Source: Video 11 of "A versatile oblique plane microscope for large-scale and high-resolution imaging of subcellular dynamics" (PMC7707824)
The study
The authors build a single-objective light-sheet microscope (oblique plane microscope) and test it on many samples, including living cells that are imaged in 3D while a small region is stimulated with light.

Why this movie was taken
It demonstrates volumetric imaging combined with local optogenetic stimulation. Mouse embryonic fibroblasts express PA-Rac1, a photoactivatable form of Rac1, a protein that drives changes in cell shape and migration. Red is mCherry (the construct listed is mCherry-PA-Rac1), imaged with a 561 nm light-sheet. The large panel is the lateral view, apparently a maximum intensity projection; the strip at the bottom is an axial cross-section of the region marked by the green rectangle. The first 15 min are without stimulation; in the next 15 min a 488 nm beam is scanned over the area marked by the blue rectangle. Green and blue rectangles are overlays, not fluorescence. One frame every 10 s, clock 0 to 1790 s. Scale bar 10 µm according to the caption.

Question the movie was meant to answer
Does activating PA-Rac1 in one part of the cell change the cell's shape or surface, and if so where and when, compared with the period before stimulation?

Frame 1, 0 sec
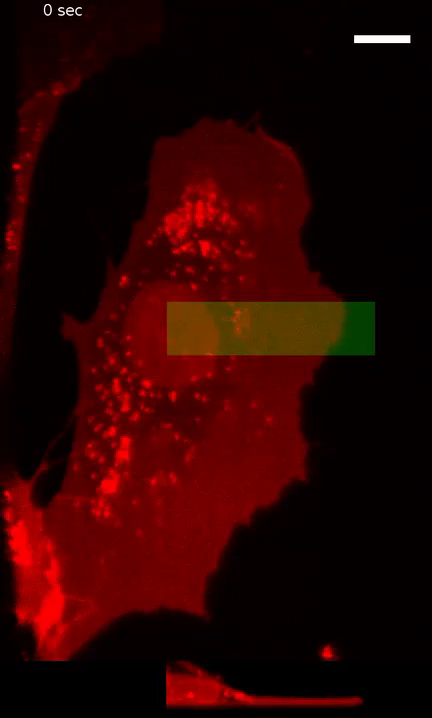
A mouse embryonic fibroblast lies spread on its substrate, carrying a Rac1 that should still be switched off. In PA-Rac1, a LOV domain caps an otherwise active Rac1 and blocks effector binding. From other work, blue light unfolds the connecting helix, freeing Rac1 to act through WAVE and Arp2/3 to build the branched actin that pushes out lamellipodia and ruffles; in the dark the cap closes again within about a minute. The 561 nm light used to image mCherry should not open LOV, so the first 15 minutes record the cell's own behaviour.

mCherry reports where the protein is and how thick the cell is, not whether Rac1 is active. It fills the cytoplasm and the rounded nucleus, and the cross-section shows the cell body thinning from the nuclear region into a flat lamella that reaches the free edge. Bright puncta crowd around the nucleus, probably endosomes or lysosomes holding mCherry that resists degradation. The margin combines a few small spikes with scalloped, concave stretches, which suggests contractile edges held between adhesions, and thin strands link the cell to a neighbour. One frame cannot show which edges are advancing. The test is whether local light makes the lamella protrude or ruffle, and whether the response stays local.

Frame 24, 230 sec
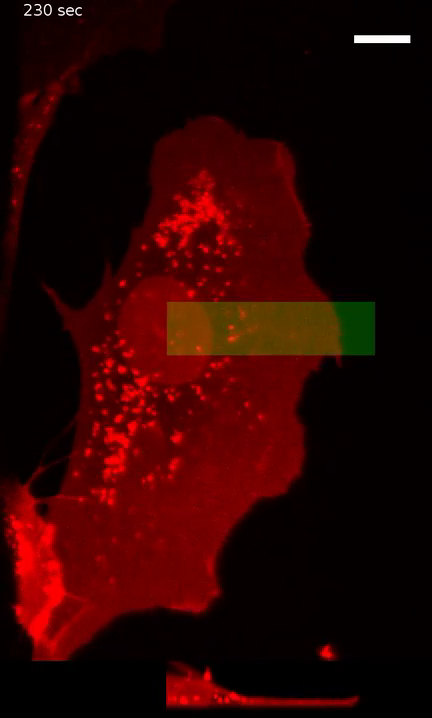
The fibroblast ruffles on its own, before any stimulation. At about 60 s the margin within the sectioned strip rises from the flat lamella; by 80 s the fold leans toward the nucleus, and it flattens by 110-120 s after travelling roughly 7 µm inward. Farther down the same side, a thin bright rim at 120 s becomes a broad patch just inside the edge by 150 s, then fades to faint streaks by 190 s. Both suggest a lamellipodium that failed to adhere, peeled up and folded back, probably carried by retrograde actin flow. mCherry brightens there because the fold adds cytoplasmic thickness, so brightness need not mean Rac1 recruitment.

Between 100 and 230 s a spike, probably a filopodium or a pointed ruffle, sweeps sideways along this margin at about 7 µm/min, projecting some 4 µm past the lamella as it crosses the strip. The spike on the opposite side also lengthens, and the perinuclear vesicles rearrange.

Endogenous Rac1 could drive this, with perhaps some dark-state leak from PA-Rac1. The margin gains little net ground. A single ruffle after illumination will therefore not prove a response; its frequency, size and location must exceed this baseline.

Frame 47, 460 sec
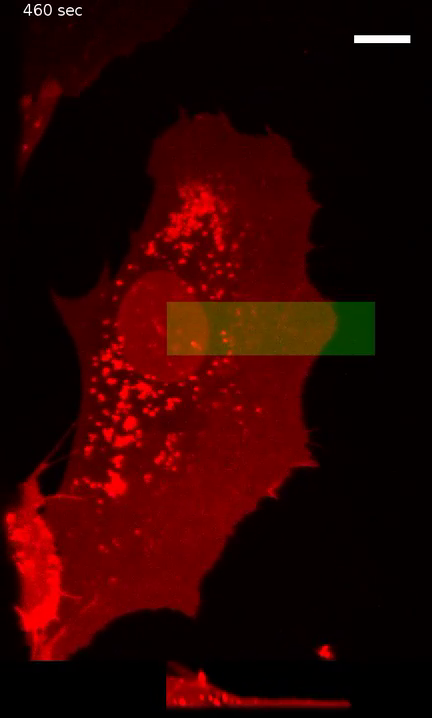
With PA-Rac1 still unstimulated, the fibroblast runs two ruffles in quick succession in the very strip being sectioned, strengthening the baseline. The lamella lies flat at 270 s. At 310 s its tip folds upward and starts inward; at 350 s a second fold rises at the edge behind it, and by 380 s the two have run together into one bright mound, with thin lamella still extending beyond it. The mound reaches about 6 µm from its starting place by 400 s and is nearly flat by 410 s; by 460 s the edge sits slightly behind its 230 s position. This rearward travel supports the earlier reading: protruding membrane that fails to adhere is probably carried back by actin flow.

Elsewhere the margin remodels without sustained advance. The lower corner brightens, then draws inward, while small spikes appear along other edges, either filopodia or retraction fibres. The spike on the opposite side, which had lengthened, now shortens, so that growth was transient. Perinuclear vesicles gather into a clump farther from the nucleus, probably by microtubule transport, and the neighbour above withdraws its process.

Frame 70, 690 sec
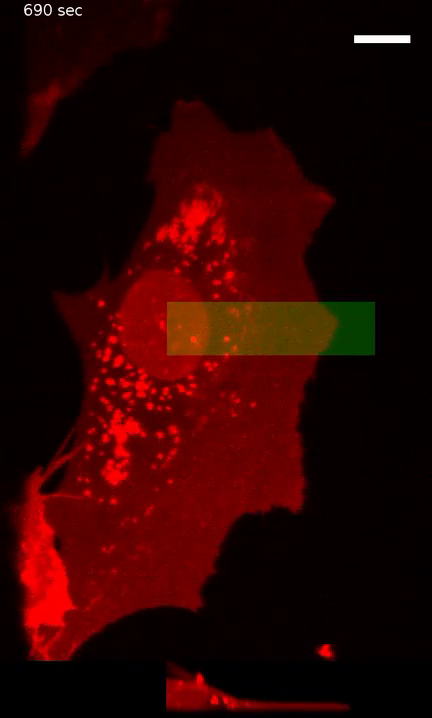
The fibroblast now makes a net advance without stimulation: below the sectioned strip, it extends a lamella several micrometres outward. By 500 s the margin has smoothed over the spike there. It draws back around it by 540 s, leaving a tapered process that thins by 580 s and is gone by 650 s, which fits a retraction fibre better than a filopodium. Just below, the edge pushes out from about 610 s and holds a broad lobe at 690 s. New adhesions probably anchor this sheet, letting actin polymerization become advance instead of a peeled-back ruffle. Higher on the same side, another corner extends while the margin between it and the strip stays concave.

Within the strip, the lamella edges forward at 500 s and tips up briefly at 540 s, then flattens with little net gain and no comparable inward-travelling fold. Baseline activity therefore varies by site and time, so even sustained local protrusion after illumination will need comparison with unlit margins.

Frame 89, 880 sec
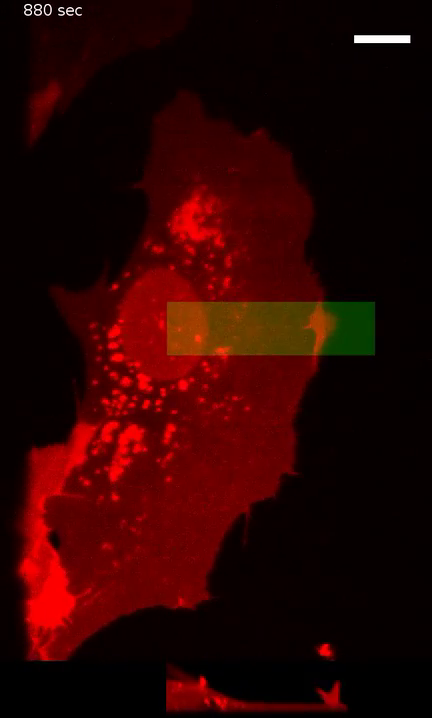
The fibroblast reaches the end of its unstimulated period in the middle of a strong ruffle at the sectioned margin. The lamella there stays nearly flat through 820 s, its tip folds upward by 850 s, and by 880 s membrane stands several micrometres tall in two prongs. No blue light has been applied, so this is baseline activity. Any ruffle seen just after 900 s could be this one continuing.

The two corners that had extended also fold: both brighten along their rims at 750 s and fade by about 780 s. The upper margin then fills out its concavity, but the lower lobe draws back by several micrometres, leaving thin spikes, probably retraction fibres. The adhesions I proposed at 690 s therefore did not hold that advance.

The neighbour spreads a sheet along the strands linking the cells, bridging much of the gap by 880 s, probably using them as an adhesive guide. Nearby vesicles regroup into elongated clusters, though a causal link is uncertain.

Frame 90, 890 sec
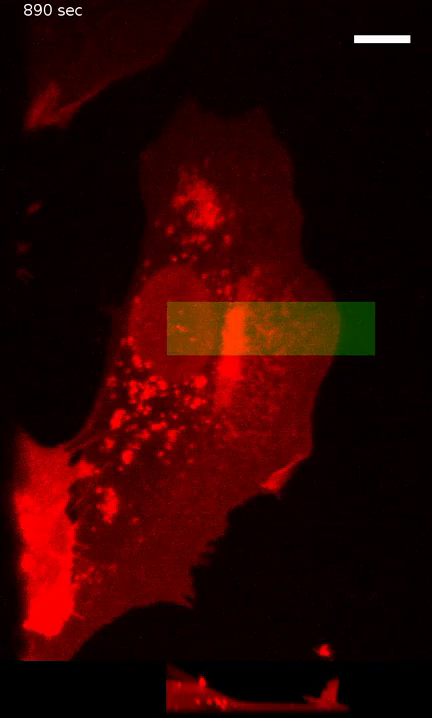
The fibroblast's ruffle still stands at the sectioned margin, its two prongs now merging into one steep fold: the ordinary 10-second progress of the unstimulated cycle. That is all I would read as happening in this interval.

The lateral view cannot be the same moment. In it the whole outline differs, the spike opposite the strip is gone, the vesicles are rearranged throughout, and the neighbour meets the cell along a different border, far more than cell crawling or vesicle transport could produce in 10 s. It also places a thick ridge beside the nucleus, where the cross-section shows only flat lamella. The separate 3D rendering of this recording keeps the 880 s outline at 890 s, with the fold still at the margin, so a lateral frame from another time was inserted here.

If it comes from the illuminated period, its rounded bulge centred on the strip, mottled lamella and inward ridge would fit Rac1-driven protrusion with ruffles carried rearward. That is a guess; this frame is not evidence for a response before 900 s.

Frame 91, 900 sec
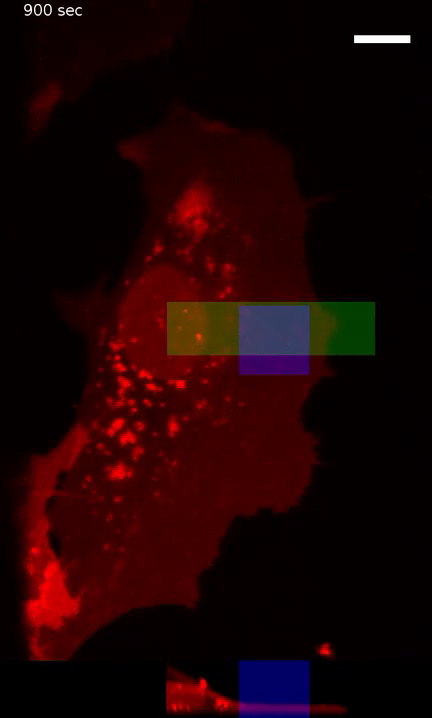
Blue light now reaches a patch of thin lamella between the nucleus and the free margin, where it should be opening the LOV caps and freeing Rac1. The fibroblast shows no response yet: the illuminated lamella lies flat in cross-section. That is expected, because uncaging takes seconds, whereas Arp2/3-driven ruffling usually needs tens of seconds or more. The lit patch stops about 5 µm short of the edge, so active Rac1 must diffuse outward to drive protrusion there, or else raise dorsal ruffles in place.

The tall marginal fold of 890 s is gone, the lower lobe stands 5-6 µm farther out than at 880 s, and the vesicles have regrouped. The cell needed about three minutes for this much change earlier, so an unrecorded pause before stimulation is far likelier than a Rac1 effect.

The lateral view lacks the inward ridge and rounded bulge, and again shows the projection opposite the strip and the neighbour's sheet along the strands, as expected if the 890 s lateral view was out of sequence. The flat lamella is now the starting point for judging the response.

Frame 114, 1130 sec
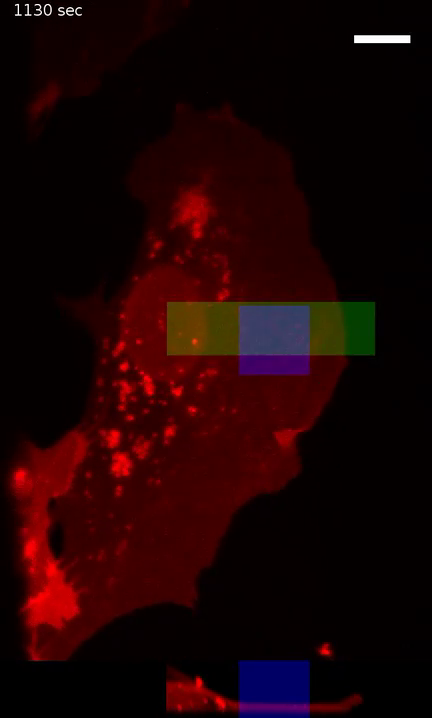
The fibroblast now pushes out the margin facing the illuminated patch, the first change that fits local Rac1 activation. By 940 s the concave edge beside and just below the patch begins to fill, and by 1020-1050 s it forms a broad convex front, 3-4 µm beyond its 900 s position both there and on the margin above the strip. In cross-section the tip starts to tilt up at 1070-1080 s and remains tilted at 1130 s with most of the gain kept.

The lit lamella itself stays thin and flat, so the response appears at the free edge rather than as dorsal ruffles in place. Active Rac1 probably diffuses those few micrometres and drives Arp2/3-dependent actin assembly at the edge. The front is wider than the patch, so the signal, or the protrusion itself, probably spreads along the margin.

Unlit margins still ruffle: the lower lobe brightens along its rim at 980 s, then retracts and folds by 1130 s. The contrast favours a local effect, but the unstimulated advance at 690 s was similar in size, so persistence matters. The rounded front also supports my guess that the 890 s lateral view came from the illuminated period.

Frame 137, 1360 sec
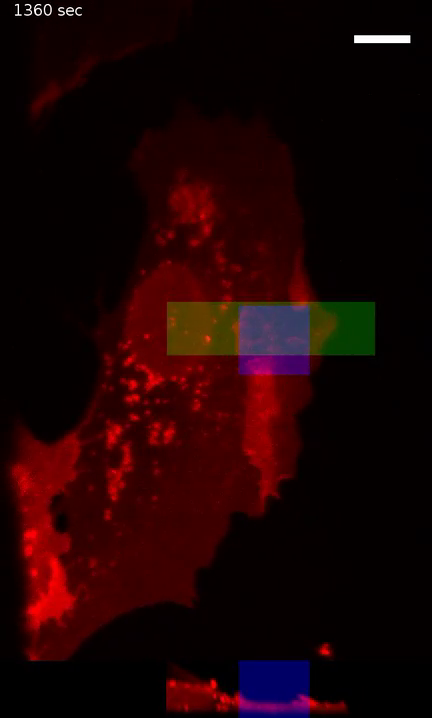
The fibroblast now converts protrusion at the illuminated side into large ruffles that travel rearward. The tip tilting at 1130 s stands several micrometres tall by 1170 s; by 1240 s the fold lies over the lit lamella, about 9 µm closer to the nucleus, and by 1280 s it has flattened some 14 µm in, twice the travel of the folds before light. A small fold comes and goes at the edge around 1260 s, another rises by 1300 s and crosses the patch, and from 1340 s the margin below folds into a long ridge. In PC-3 cells, locally lit PA-Rac1 likewise gave flat extension first, then ruffling [PMC4029798].

My emphasis on a free-edge response is now too narrow: the lit lamella stays thicker and uneven between folds, either dorsal ruffles built there by active Rac1 or remnants of folds carried in. The edge has given back nearly all its gain, and the small bulge level with the patch is close to the 900 s outline.

Folds also arise beyond the light, from spreading Rac1 or baseline activity. On the opposite side, the long-lived pointed projection starts collapsing into thin strands from about 1170 s, probably retraction fibres.

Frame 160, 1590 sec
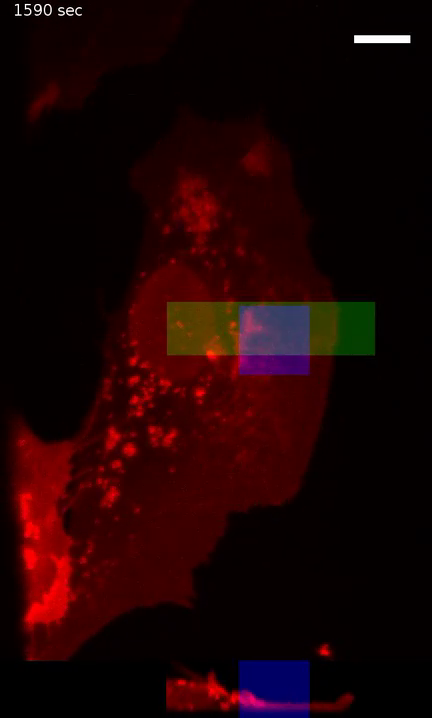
The fibroblast completes another full protrude, fold and rebuild cycle on the illuminated side. As the old ridge fades toward the nucleus, lamella fills out a smooth convex front by 1440 s. By 1480 s the margin from the strip down to the lower corner stands up as one tall fold, and by 1510 s that fold lies over the lit patch. It slows beyond 1530 s and settles about 16 µm from where it rose. A new front has spread by 1590 s, its tip already tilting up again.

The fold shifts about 10 µm in roughly 30 s, near 19 µm/min, whereas retrograde actin flow in cultured cells ran at 0.5-7 µm/min even in the lamellipodium [PMC2535565]. My earlier flow explanation is therefore incomplete: the sheet probably also topples backward. Folds do not clearly come more often than before light; what has grown is their size and reach, consistent with active Rac1 supplying a larger sheet for each fold.

Remnants thicken at the patch's nuclear side. The strip's edge gains only about 1 µm net, while the margin below gains several. The unlit upper corner also folds inward, so ruffling is not exclusive to the lit side. Opposite the patch, the last strands of the projection disappear.

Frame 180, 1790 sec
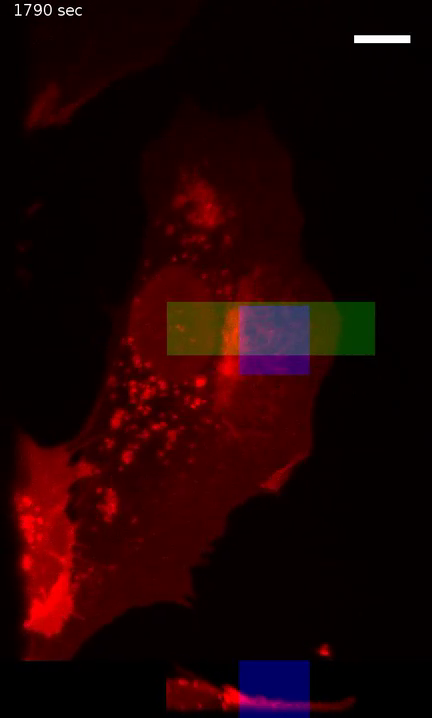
The fibroblast ends the illuminated period by folding back another large sheet and regrowing its edge. From 1590 to 1690 s the front stays broad while its tip tilts higher. At 1720 s a long stretch of margin stands up and leans over the lit patch. The fold moves about 9 µm inward by 1760 s, then about 4 µm more by 1790 s, compacting into a thick ridge between patch and nucleus. This fast-then-slower travel suits a sheet that topples, then is dragged inward by actin flow.

A fresh edge bulges level with the patch, but the flanking margins have drawn back, so net gain is only about 1 µm. After each large fold the edge has returned to almost the same line, where adhesions probably hold the lamella. Active Rac1 probably promotes protrusion faster than new adhesions can secure it. The side facing away from the light is now smooth and several micrometres farther in, which could mean the cell is polarizing toward the patch. The case for a local response rests on fold size, site and lamellar mottling, without a light-insensitive control.

The outline, vesicles and ridge coincide with the 890 s lateral view, which therefore belongs here.

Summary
PA-Rac1 couples blue light to cell shape. From other work, light uncaps Rac1, which acts through WAVE and Arp2/3 to build branched actin that pushes membrane outward. Here mCherry reports protein distribution and cell thickness, not Rac1 activity or actin.

Before light, the fibroblast already ruffled: margin folds rose at about 60, 310, 350 and 840 s, and those followed to their end moved 6-7 µm inward. A lobe below the strip advanced by 690 s but later withdrew. At 900 s, probably after an unrecorded pause of a few minutes, the lamella lay flat as light began. From 940 to 1050 s the margin facing the lit patch filled out 3-4 µm, then tilted up. Large folds rose at about 1170, 1470 and 1710 s and swept 14-17 µm inward over the patch, with smaller ones between, while the edge regrew behind them and the lit lamella grew mottled. By 1790 s a thick ridge lay between patch and nucleus. On the opposite side, a long-lived projection collapsed from about 1170 s and was gone by 1500 s. Sheets probably extended, failed to adhere, toppled, and were then dragged inward by actin flow.

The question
Partly. Illumination was followed by a local change: the nearby edge bulged from about 940 s and became convex by 1020-1050 s, then broad folds crossed the lit patch, with ridges at 1360 and 1790 s. Folds were not clearly more frequent than before light, but they were larger and travelled about twice as far. Net gain at the strip's edge was only about 1 µm from 900 s, so surface form changed more than cell extent. The order, extension then ruffling, matches locally lit PA-Rac1 in PC-3 cells [PMC4029798].

Causation is not settled. The same margin ruffled before light, unlit margins kept ruffling, fold timing was irregular, and there is one cell without a light-insensitive control. The 890 s lateral view is the 1790 s view, misplaced, and cannot serve as baseline; its cross-section still shows an unstimulated fold.

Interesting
1. Folds start fast and slow down: the last travelled about 9 µm inward from 1720 to 1760 s, then about 4 µm by 1790 s. The 1470 s fold reached 19 µm/min, above the 0.5-7 µm/min reported for lamellipodial flow [PMC2535565]. This could mean mechanical toppling followed by actin-driven transport. Moderately sure, from few cycles at 10 s sampling. Test with faster volumes and actin speckles, with and without blebbistatin.

2. Repeated protrusion yields almost no lasting advance; after each large fold the edge returns to nearly the same line, suggesting that adhesion, rather than Rac1, limits spreading. The repeated regrowth is clear; the cause is a guess. Test by imaging paxillin and varying fibronectin density while stimulating; denser ligand should turn folds into advance.

3. The lit lamella becomes mottled, and folds collapse into a ridge near the nucleus. Closing ruffles might trap fluid as macropinosomes, or the texture may simply be dorsal ruffles and remnants. Low confidence: no sealed vesicles are resolved, and in RPE1 cells macropinosomes formed when PA-Rac1 was switched off [PMC8042924]. Test with fluorescent dextran and a PI3P marker, comparing lit and unlit lamella during and after light, with light-insensitive PA-Rac1 as control.

